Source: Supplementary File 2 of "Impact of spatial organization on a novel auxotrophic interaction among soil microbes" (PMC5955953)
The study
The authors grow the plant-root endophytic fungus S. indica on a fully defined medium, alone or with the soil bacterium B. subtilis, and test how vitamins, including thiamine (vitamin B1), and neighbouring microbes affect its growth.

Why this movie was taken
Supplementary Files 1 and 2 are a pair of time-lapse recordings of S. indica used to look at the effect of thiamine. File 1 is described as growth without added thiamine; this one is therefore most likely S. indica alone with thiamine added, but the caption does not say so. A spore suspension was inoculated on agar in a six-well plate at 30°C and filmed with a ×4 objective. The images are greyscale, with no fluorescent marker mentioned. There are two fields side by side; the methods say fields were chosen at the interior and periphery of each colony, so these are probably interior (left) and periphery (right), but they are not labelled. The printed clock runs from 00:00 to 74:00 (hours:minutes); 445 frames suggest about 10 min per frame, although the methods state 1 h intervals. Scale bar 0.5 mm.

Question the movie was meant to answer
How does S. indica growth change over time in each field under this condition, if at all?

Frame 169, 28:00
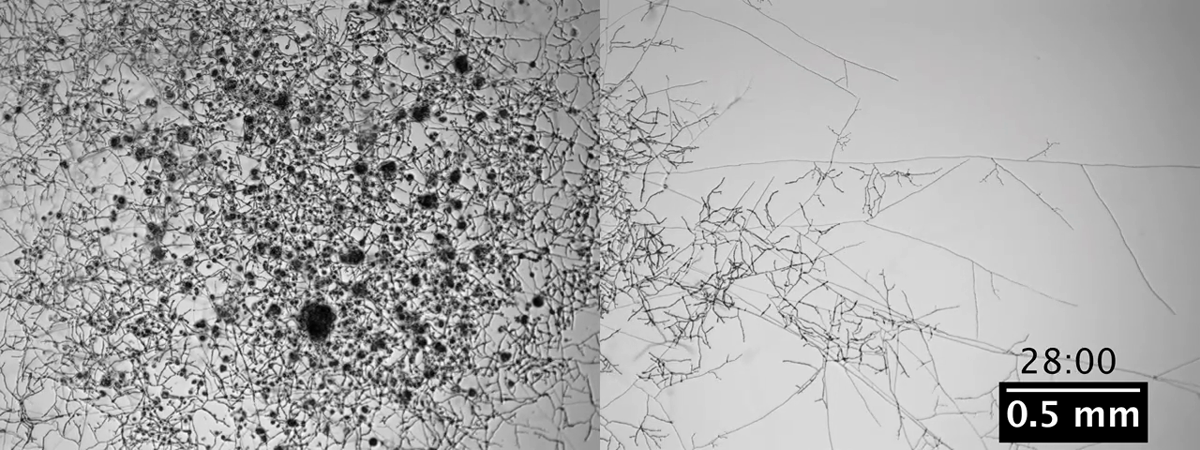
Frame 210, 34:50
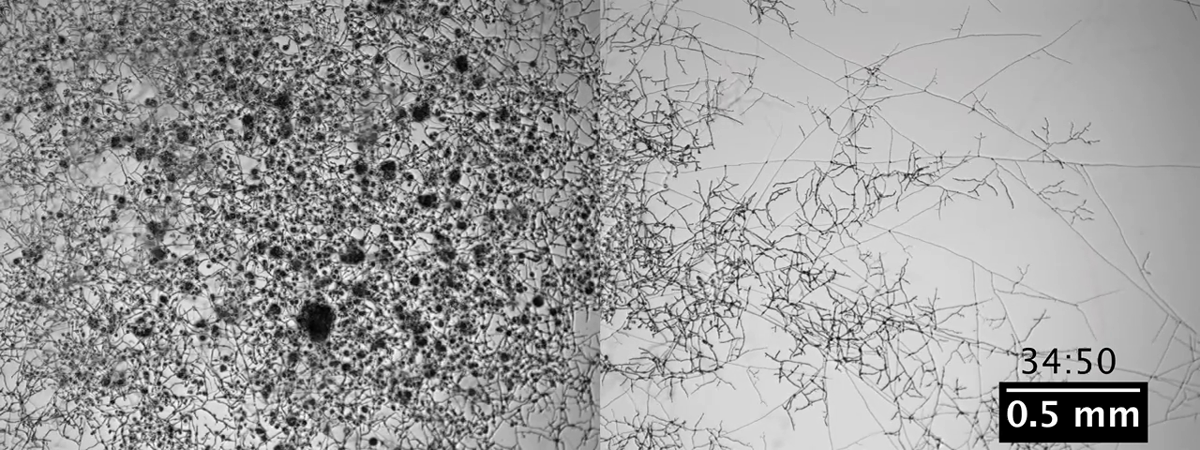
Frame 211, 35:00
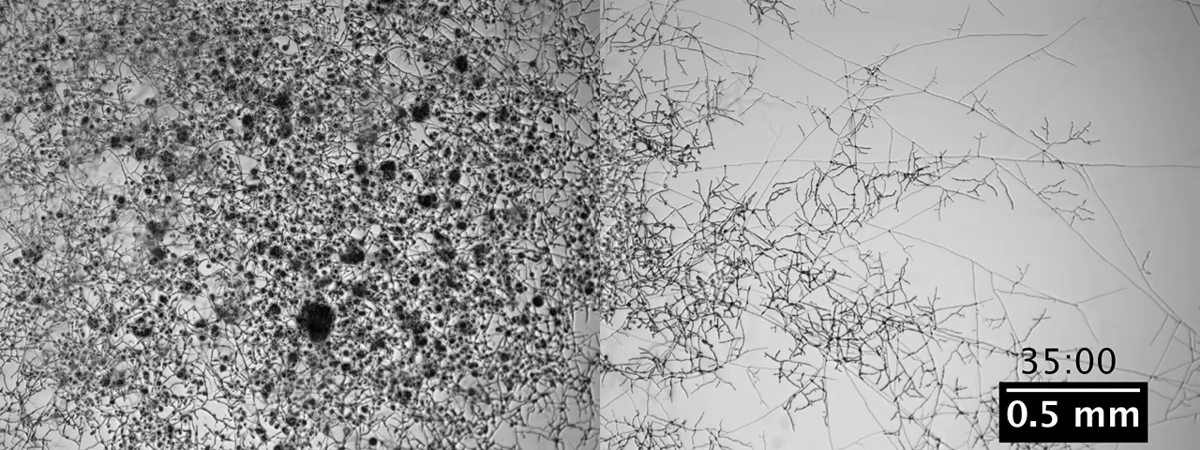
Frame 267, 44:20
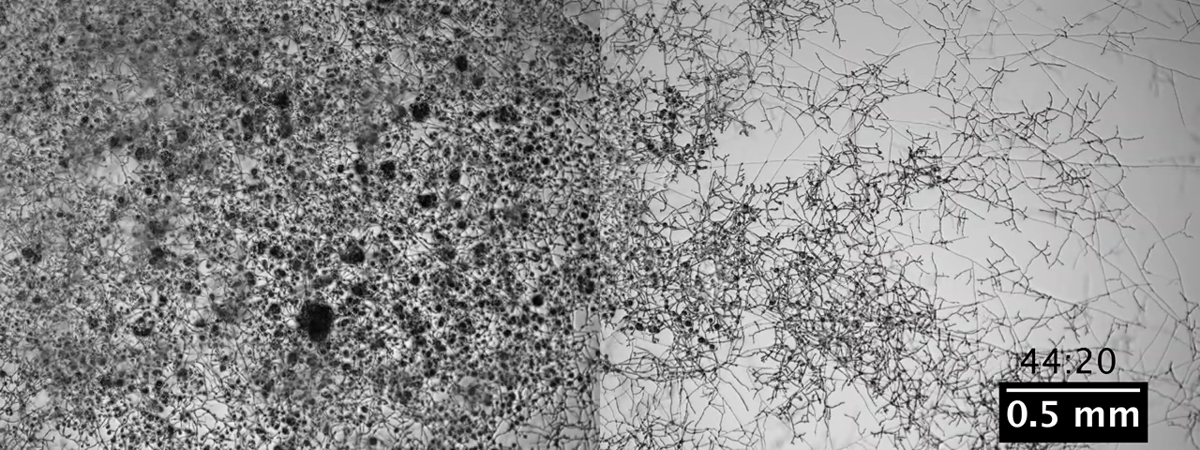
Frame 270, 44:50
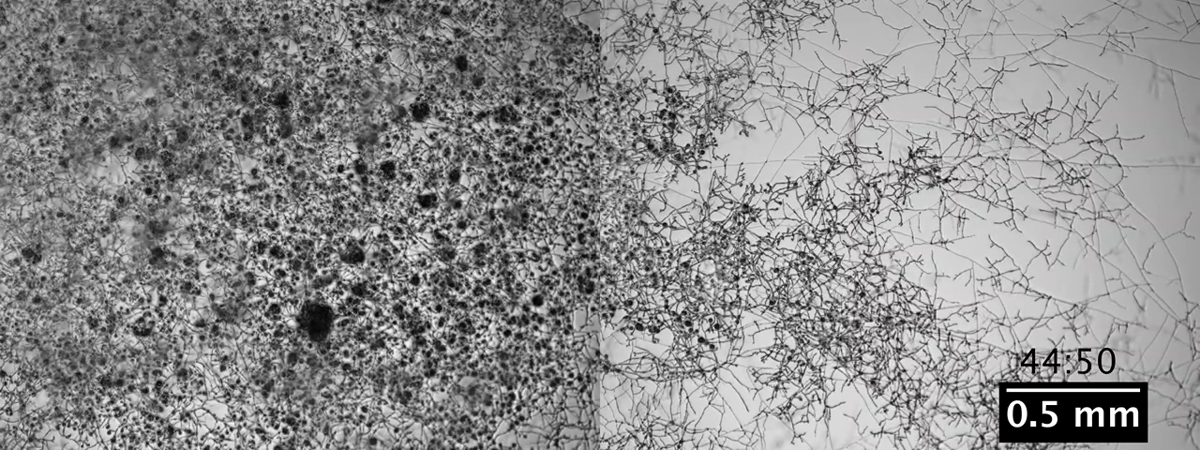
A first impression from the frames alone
A runner tip arrests for over four hours in open agar, forks at the same point, and that point later carries an early, prominent dark swelling. Seen: the tip advances at roughly 140 µm per hour from 25:20 to 27:20 (my estimate from the sheets). It then holds the same position at 27:20, 28:00, 29:30 and 31:40. By 33:40 two arms leave from that point, and by 38:00 a small cluster of branchlets surrounds it. A distinct dark body sits there by about 52:50–54:20, before most neighbours darken, and remains to 74:00. A lateral farther back on the same hypha keeps growing during the halt, so supply may have been diverted, but nothing visible blocks the tip. Inference: the stalled apex lost its single growth centre, then re-polarised into several apices, and the resulting node became a preferred storage site. This differs from the roughly one-hour stop at 30:00, where a branch arose close behind the apex and the original tip resumed. It suggests that a hypha's growth history may predict where swelling starts.

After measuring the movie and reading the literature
A stalled fungal tip restarts by sprouting sideways
One fungal thread stopped in open agar for about four and a half hours and then sprouted two side arms just behind its old tip, but the dark swelling later seen there appears to have formed on a different thread that grew into the same spot.

The claim that a hypha's growth history predicts swelling was not properly tested: it needs many arrested nodes against matched sites, and only one arrested node and one undelayed fork could be compared. What can be judged is one tip, one node and a few comparisons.

Serendipita indica explores bare agar with long runners. One advances at about 140 µm/h, then stops within a frame or two. Its tip stays within one or two pixels from 27:20 to 31:50, with image drift under 0.6 px in the whole movie and neighbouring tips still growing. The last stretch of hypha darkens in the final hour or so. Two arms then leave opposite flanks just behind the apex, which stays as a stump. The old apex was replaced by subapical branches; it did not split. Refilling with cytoplasm would fit the darkening, but the stretch behind rose in contrast earlier, and a focus change could look similar, so this is unproven.

Of six candidate tips inspected by eye, two halted for hours and restarted behind the stump: this one, and one in File 1 without thiamine after about six hours, with a single arm. One forked without delay and then stopped, one stopped for good, and two were not arrests. Most automatic hits were not inspected, so no rate is given. The cause of the halt is unknown.

The swelling seems a separate matter. A branch from the lower left reaches the old stump at about 43:50-44:10, thickens, crosses the node and swells at its leading end by about 48:00 (body darkening timed). Against this, the stump was already dark before contact and darkened further later, and my point measurements failed to time the arriving hypha, so the reading rests on images. The body is among the earliest in its sparse neighbourhood, though not in the field. The other terminal fork gained no prominent body. Fusion of newcomer and stump, or swelling set off by contact, cannot be excluded without membrane or nuclear markers.

The source paper uses these films for bulk growth; the parts read do not describe single tips. The nearest known behaviour is in arbuscular mycorrhizal fungi, where arrested hyphae withdraw and refill cytoplasm and branch just behind the tip. Ours is a probable new case of that kind in two tips. Next: cytoplasm and septum stains during halts, and counts of which hypha carries each body.

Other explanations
1. The arrested node became a preferred storage site (about 15%). For: locally early, and the stump darkened before and after contact. Against: the body forms on the arriving hypha, and the other terminal fork in this movie gained no prominent body while its neighbours swelled (1 of 1 comparison; that tip forked without a halt, so it is not an exact match). The File 1 node did not swell, but no swelling is seen near it, so it is not a fair test. 2. Tip left the focal plane (about 7%): the end stays sharp and branches leave it; 2D images cannot settle it. 3. Global disturbance or frozen frames (about 1%): other tips grow. 4. Supply diverted to the lateral farther back (untested, perhaps 30% as a contributor): laterals grow during the halt. 5. Lack of thiamine is not needed for a halt, if this movie is the thiamine condition, which the caption does not state. 6. Contact or obstacle: none visible.

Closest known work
PMC10964749 (opened in part) is the nearest: arbuscular mycorrhizal hyphae in microchannels arrest, withdraw cytoplasm, refill, and branch shortly behind the tip at an obstacle; reversible retraction is also reported in open space, and some hyphae freeze for tens of hours. Same: arrest and subapical restart. Different: another phylum, and retraction and septa seen directly. Left as new: two S. indica tips doing this on open agar, one with paired arms. Abstracts only: PMC8092280 (hyphae in 1 µm channels, confinement), PMC5261818 (new tips after neutrophil contact), PMC12069525 (subapical cells support tip growth), all; PMC7076966 (S. indica chlamydospore yield).

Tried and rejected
A first endpoint tracker missed the known halt (failed positive control) and was discarded. A looser one recovered it as a 27-frame stop, but most of its hits are dense-region noise, crossings or contrast gaps, and most were not inspected, so no rate of arrest is claimed. (916,150) is a runner passing on, not an arrest; at (1037,57) the tip kept growing past a new branch. A tip-to-base darkening wave was considered and withdrawn because the proximal stretch rose first. The needed test, time to first dark body at arrested versus matched unforked sites, was not run: too few clean events. Thiamine content of this movie is inferred, not stated.

